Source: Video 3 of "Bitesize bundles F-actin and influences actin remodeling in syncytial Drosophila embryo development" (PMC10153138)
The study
The authors deplete Btsz from early Drosophila embryos with maternally driven RNAi, using an shRNA against a sequence shared by all Btsz isoforms. They image actin, spindles and nuclei in the living embryo. At these stages the embryo is a syncytium: many nuclei share one cytoplasm and lie beneath the surface.

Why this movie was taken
It follows nuclei at the surface of living embryos with Histone::GFP, a nuclear marker, shown in grey. Left panel: control RNAi. Right panel: Btsz RNAi. The printed clock runs from 00:00 to 13:18, apparently min:s, over 39 frames, so about 21 s per frame. Each panel has a scale bar, but its length is not stated. The exact stage (late syncytial or cellularization) and whether frames are projections or single slices are not stated for this file.

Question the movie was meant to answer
How do the appearance, spacing and number of nuclei at the embryo surface compare over time between control and Btsz-depleted embryos?

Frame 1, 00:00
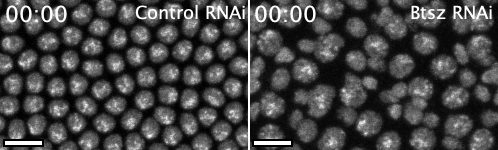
The early fly embryo is one shared cytoplasm in which a layer of nuclei lies just beneath the plasma membrane, and Histone::GFP marks the chromatin of each. In the syncytial cycles known from other work, each nucleus with its centrosomes organizes an actin cap. At division, furrows between caps keep neighbouring spindles from colliding, while microtubules and actin space the nuclei evenly. Nuclei damaged by faulty division are often dropped into the interior. Btsz is a Synaptotagmin-like protein whose family is linked to membranes, and it has been tied to actin organization, so depleting it tests whether this order depends on it.

Both embryos appear to be in interphase: the chromatin is decondensed within rounded nuclei, with brighter patches that are probably heterochromatin, and no condensed plates are visible. Control nuclei are nearly uniform in size and form a regular, well-separated array. The Btsz-depleted embryo already holds a disordered population, in which oversized nuclei sit among small, sometimes elongated ones, several touch or overlap, and bare gaps separate them. The large nuclei probably carry extra chromosomes from fused spindles or failed segregation, and the small ones may have received too few, although some could simply lie deeper. Those divisions would have preceded this frame, so the cause is inferred.

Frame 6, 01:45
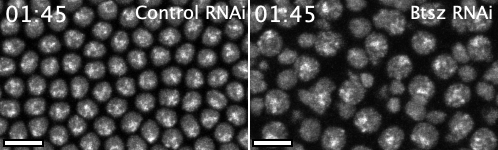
The Btsz-depleted embryo is probably losing some of its smaller nuclei from the surface layer, while its oversized nuclei stay. At one border of the imaged area, an elongated small nucleus narrows steadily over about a minute to a faint dot, and several other small nuclei, both at the opposite border and in the crowded clusters, also shrink or dim. Their large neighbours keep their size and bright chromatin patches, which argues against a general focus shift. Sinking into the interior fits best, since a nucleus leaving the imaged depth shows an ever smaller cross-section, but the movie does not show depth, and local tilting or chromatin breakdown remains possible. If they are sinking, weak anchoring to centrosomes or cortical actin could be the reason.

Other nuclei press together: one small nucleus now joins the outline of a large one, though overlap could mimic fusion. Control nuclei hold their spacing with only slight drift. Chromatin stays decondensed in both embryos, so these rearrangements are occurring without a visible division.

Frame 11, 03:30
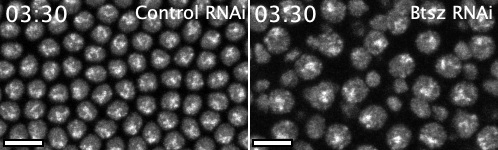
The Btsz-depleted embryo keeps losing small nuclei from its surface layer, and the loss is gradual and selective. A medium-sized, evenly textured nucleus fades almost to background, a few faint small ones disappear, and several others shrink over successive frames. Their oversized neighbours hold their diameter and bright chromatin patches, so bleaching or a whole-field focus change is unlikely. Progressive sinking remains the best explanation, perhaps because these nuclei have lost their centrosomes or their hold on cortical actin, neither of which is labelled here.

The joined outlines now look more like overlap than fusion. One large nucleus and its small partner show a clearer boundary as the small one shrinks, another small nucleus moves away from its large neighbour, and a triangular mass rounds up as its side lobe fades. Because departing nuclei leave gaps that do not close, the layer is thinning. Control nuclei keep their number, size and spacing, and neither embryo divides.

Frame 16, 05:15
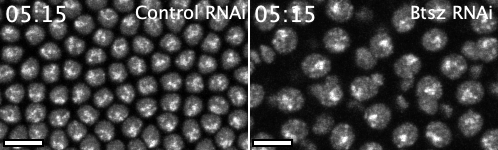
The Btsz-depleted embryo keeps dropping small nuclei from its surface layer, one at a time. Around one large nucleus, an elongated small neighbour fades out within about a minute, a rounder one follows some 20 s later, and a third separates from its large partner before dimming almost to nothing. That clean separation supports contact or overlap over fusion for this pair. Because the losses are staggered and nearby large nuclei stay sharp, each small nucleus probably loses its own anchorage and sinks, rather than the whole layer moving. The large ones may hold on through extra centrosomes, but that is a guess.

Other small nuclei move up against large ones, suggesting that whatever normally keeps nuclei apart, probably actin and microtubules, is weak here. One large nucleus becomes more lobed and gains a new bulge, either from its own deformation or from a small nucleus pressed against or beneath it. Control nuclei keep their even spacing, and neither embryo shows chromosome condensation.

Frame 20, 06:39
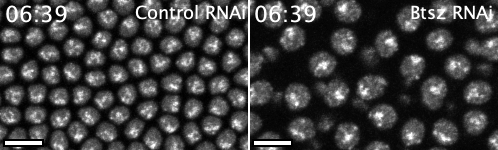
The Btsz-depleted embryo is clearing the small nuclei that had crowded against its oversized ones, which leaves a sparser layer of mostly large, rounded nuclei. The lobed nucleus shows this best: its upper bulge fades within about a minute and its left bulge shrinks and dims, while the main body becomes round and keeps its bright chromatin. This now favours separate small nuclei, pressed against or beneath it, over deformation of the large nucleus itself. A medium-sized nucleus also fades in place to a faint haze, and several small ones nearly vanish, as expected if they are sinking out of the imaged depth.

Two other pairs are less clear. One small bud merges into its large neighbour's now smooth oval outline, and another small nucleus becomes harder to separate from its partner. Sliding underneath is likely, but fusion cannot be excluded. Control nuclei keep their number and spacing, and both embryos remain in interphase.

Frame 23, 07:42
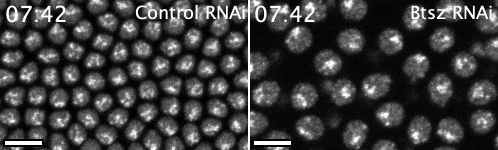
The Btsz-depleted embryo has nearly finished clearing small nuclei from the imaged layer, and its large nuclei remain in interphase. The medium-sized nucleus that had become a haze is now almost gone, and several isolated small ones fade out over successive frames. One small nucleus pressed against a large partner is slower to go: it dims and shrinks slightly but keeps a visible boundary, so contact alone has not led to fusion.

Both unresolved pairs now shrink toward a single nucleus: one oval tapers as its lower end narrows and dims, and the other loses its pointed tip. The histone signal of each pair has fallen almost to that of one lone large nucleus. A fused nucleus should have kept the chromatin of both, so the small partners are more likely sliding beneath and sinking.

The large nuclei drift together in one direction by about a quarter of their diameter, a drift that began around 02:00 and is now clearly faster than at 05:15. They keep their neighbours and sharp chromatin patches. Bulk cytoplasmic flow or movement of the embryo could explain this; they are not spreading to fill the gaps. Control nuclei keep their number and spacing, and neither embryo condenses its chromatin.

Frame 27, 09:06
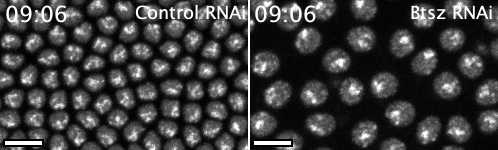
The Btsz-depleted embryo has now all but finished sorting its layer: almost only large nuclei remain, well separated and smoothly outlined. The small nucleus pressed against a large partner loses most of its signal within about 20 s, then lingers as a thinning haze, while the partner keeps its size and bright chromatin. That fits the small one sinking separately. The two nuclei that had looked fused with small partners are also round now, and each has the same area and histone signal as a large nucleus that never had a partner. Neither has visibly gained chromatin, so both outlines were most likely overlap. Only faint remnants persist, including some near the outer edge.

The large nuclei keep drifting together by roughly a third of their diameter with little change in spacing, so the gaps stay open and bulk movement still fits best. Control nuclei hold their dense array.

Neither embryo has condensed its chromatin in nine minutes. Such a long interphase, with prominent probable heterochromatin, suggests cycle 13 or 14, since earlier syncytial interphases are known to be shorter.

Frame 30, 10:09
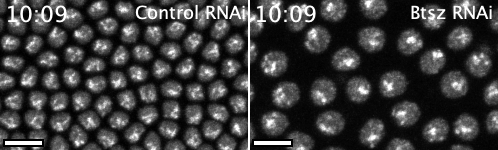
The Btsz-depleted embryo has largely stopped losing nuclei and now holds a stable, sparse layer, at roughly two-fifths of control density. The last haze beside one large nucleus thins almost to background, and a faint remnant lingers near the outer edge, but no large nucleus leaves.

The survivors are round and nearly identical in size, which makes me less sure of the earlier reading that they carry extra chromosomes, since random segregation errors should give a spread of sizes. An embryo one cycle behind could also have larger nuclei. In other work, DNA content sets nuclear growth early in interphase while nuclear density limits it later (PMC5374399), but these nuclei have not enlarged as their neighbours vanished, so extra room is not visibly making them grow now. Histone signal alone has not settled this.

The large nuclei drift the same way again by about a third of their diameter, some going nearly twice as far as others. Cytoplasmic flow could move them unevenly, but so could rolling of a curved embryo, and the gaps remain open. Each nucleus keeps its bright chromatin cluster, probably heterochromatin, without condensing. Control nuclei hold their dense array in interphase.

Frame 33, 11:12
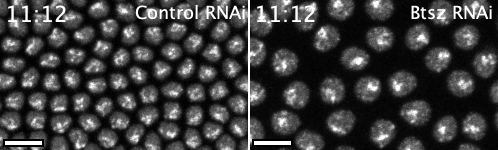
The Btsz-depleted embryo has finished shedding nuclei from the visible layer, and the remaining population now moves without changing. Every large nucleus that stays in view keeps its size, round outline and bright chromatin cluster. The nuclei entering at the trailing edge are also large and well separated, so the sparse layer extends beyond this field.

The nuclei travel steadily in the same direction, but those at the rear cover about two-fifths of a diameter while several at the front cover only about a quarter. Spacing along the drift therefore shortens by a few percent, too little to fill the gaps. This gradient again suggests that moving cytoplasm carries the nuclei, although rolling of a curved embryo could also make displacements unequal. Each chromatin cluster stays on roughly the same side of its nucleus, so the nuclei are carried along without obvious spinning.

Control nuclei barely move within their dense array, and both embryos remain in interphase.

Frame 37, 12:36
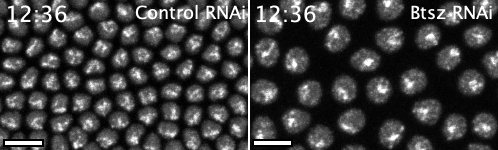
The large nuclei of the Btsz-depleted embryo are still being carried along without any visible change of state: none shrinks, fades, divides or joins another. Nearly all move the same way by about two-fifths of a diameter, with only small differences between front and rear. The spacing gradient I described at 11:12 is therefore weaker here, so movement of the whole embryo is as plausible as cytoplasmic flow.

Nuclei newly brought into view at the trailing edge are also large, rounded and well separated, which extends the sparse layer further. Neighbours keep their order and the gaps stay open, so this interphase layer is not visibly re-spacing itself to make up for the lost nuclei.

Within each large nucleus, the probable heterochromatin subtly changes shape but stays as an off-centre cluster. In cycle 14, such regions are known to gather into a chromocenter, but this is only a hint of stage. Control nuclei hold their dense array, also without condensing.

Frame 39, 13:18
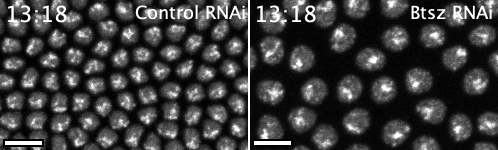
The Btsz-depleted embryo ends the movie in a steady state: its sparse layer of large interphase nuclei loses no members and does not re-space. The nuclei glide on together by about a fifth of a diameter in 42 s, the same pace as before and with little change in spacing, so cytoplasmic flow and whole-embryo movement remain equally plausible. The chromatin clusters stay off-centre and only flicker in shape. Control nuclei hold their dense array, and neither embryo has divided in 13 minutes.

Control nuclei have narrowed by about a tenth since 00:00, while the large Btsz-depleted nuclei have not changed width. The narrowing may be nuclei lengthening inward, since by the end of cycle 14 they are known to be about twice as long as wide (PMC11450824). The surviving nuclei were about a third wider than controls at the start, so perhaps twice their volume, and are now nearly half wider. They were already large before their small neighbours vanished, so that loss did not enlarge them. Before the loss the layer held almost as many nuclei, large and small, as the control, so simply being one cycle behind does not explain it well. Earlier division errors followed by selective sinking of defective nuclei, perhaps through weakened cortical actin, fit best, though neither errors nor actin were seen here.

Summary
The early fly embryo keeps its nuclei in one layer beneath a shared membrane. In other work, actin and centrosome-based microtubules space and anchor them, and nuclei from failed divisions are arrested and lost inward, typically during interphase 14 (PMC13197460). Control nuclei held a dense, even array throughout, narrowing together by about a tenth. The Btsz-depleted embryo was already disordered at 00:00, with large nuclei among small, crowded ones. From about 01:45 to 09:06 the small nuclei shrank and faded one by one, while large neighbours kept their size and sharp chromatin. Two pairs that looked fused ended as single nuclei of ordinary size and histone signal, so they were most likely overlaps. After about 10:09 a sparse layer of large, rounded nuclei remained, drifting together without closing its gaps. Neither embryo condensed its chromosomes in 13 minutes, which suggests a long interphase of cycle 13 or 14. The best explanation is earlier division errors followed by sinking of defective nuclei, perhaps through weak cortical actin. The errors, the actin and the depth were not seen.

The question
The movie answers the descriptive question clearly for these two embryos. Control nuclei stay uniform, evenly spaced and constant in number (58 to 59 in the counted area). Btsz-depleted nuclei begin mixed in size, clustered and unevenly spaced, with about 22 large and 30 small ones, nearly the control number (00:00). The small ones then vanish (05:15, 07:42), leaving about 23 large, rounded, widely separated nuclei, two-fifths of control density (11:12, 13:18). The large population hardly changes in number or size, so the small nuclei account for the loss. The cause is answered only partly: one embryo per condition is shown, no division is seen, drift changes which nuclei are in view, and fading does not prove sinking.

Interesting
1. The Btsz-depleted embryo loses small nuclei selectively and at staggered times. This could be quality control that removes nuclei damaged in the last division. In another movie of this study, several boundaries between surface domains, probably actin-lined furrows, break down in the Btsz-depleted embryo while control boundaries persist; losing such barriers could let spindles collide. I am fairly sure of the selectivity, less of sinking, because a local tilt or depth difference could hide small nuclei already lying deeper. Deep z-stacks with centrosome and DNA-damage markers, starting before the preceding mitosis, would test it.

2. Bright chromatin gathers from scattered patches at 00:00 into fewer, stronger clusters. The brightest chromatin rises from about 2.1 to 2.8 times the nuclear median in large Btsz-depleted nuclei, and from 2.0 to 2.35 in controls, mostly before about 07:00. This may be the gathering of pericentromeric heterochromatin known at genome activation (PMC8116211), continuing despite depletion and hinting at cycle 14 in both. I am moderately unsure, since focal depth could contribute. HP1 imaging and timing from the last mitosis would test it.

3. The surviving nuclei neither spread into the gaps nor grow, and do not narrow as controls do. They are a third wider than controls at the start and nearly half wider at the end. They may be polyploid, though their near-identical size argues against random errors. An embryo one cycle behind is possible, but the nearly control-like starting number makes that less simple. I am sure of the gaps and sizes, unsure of the cause. Chromosome-specific FISH, cycle-staged imaging and microtubule imaging would distinguish these.

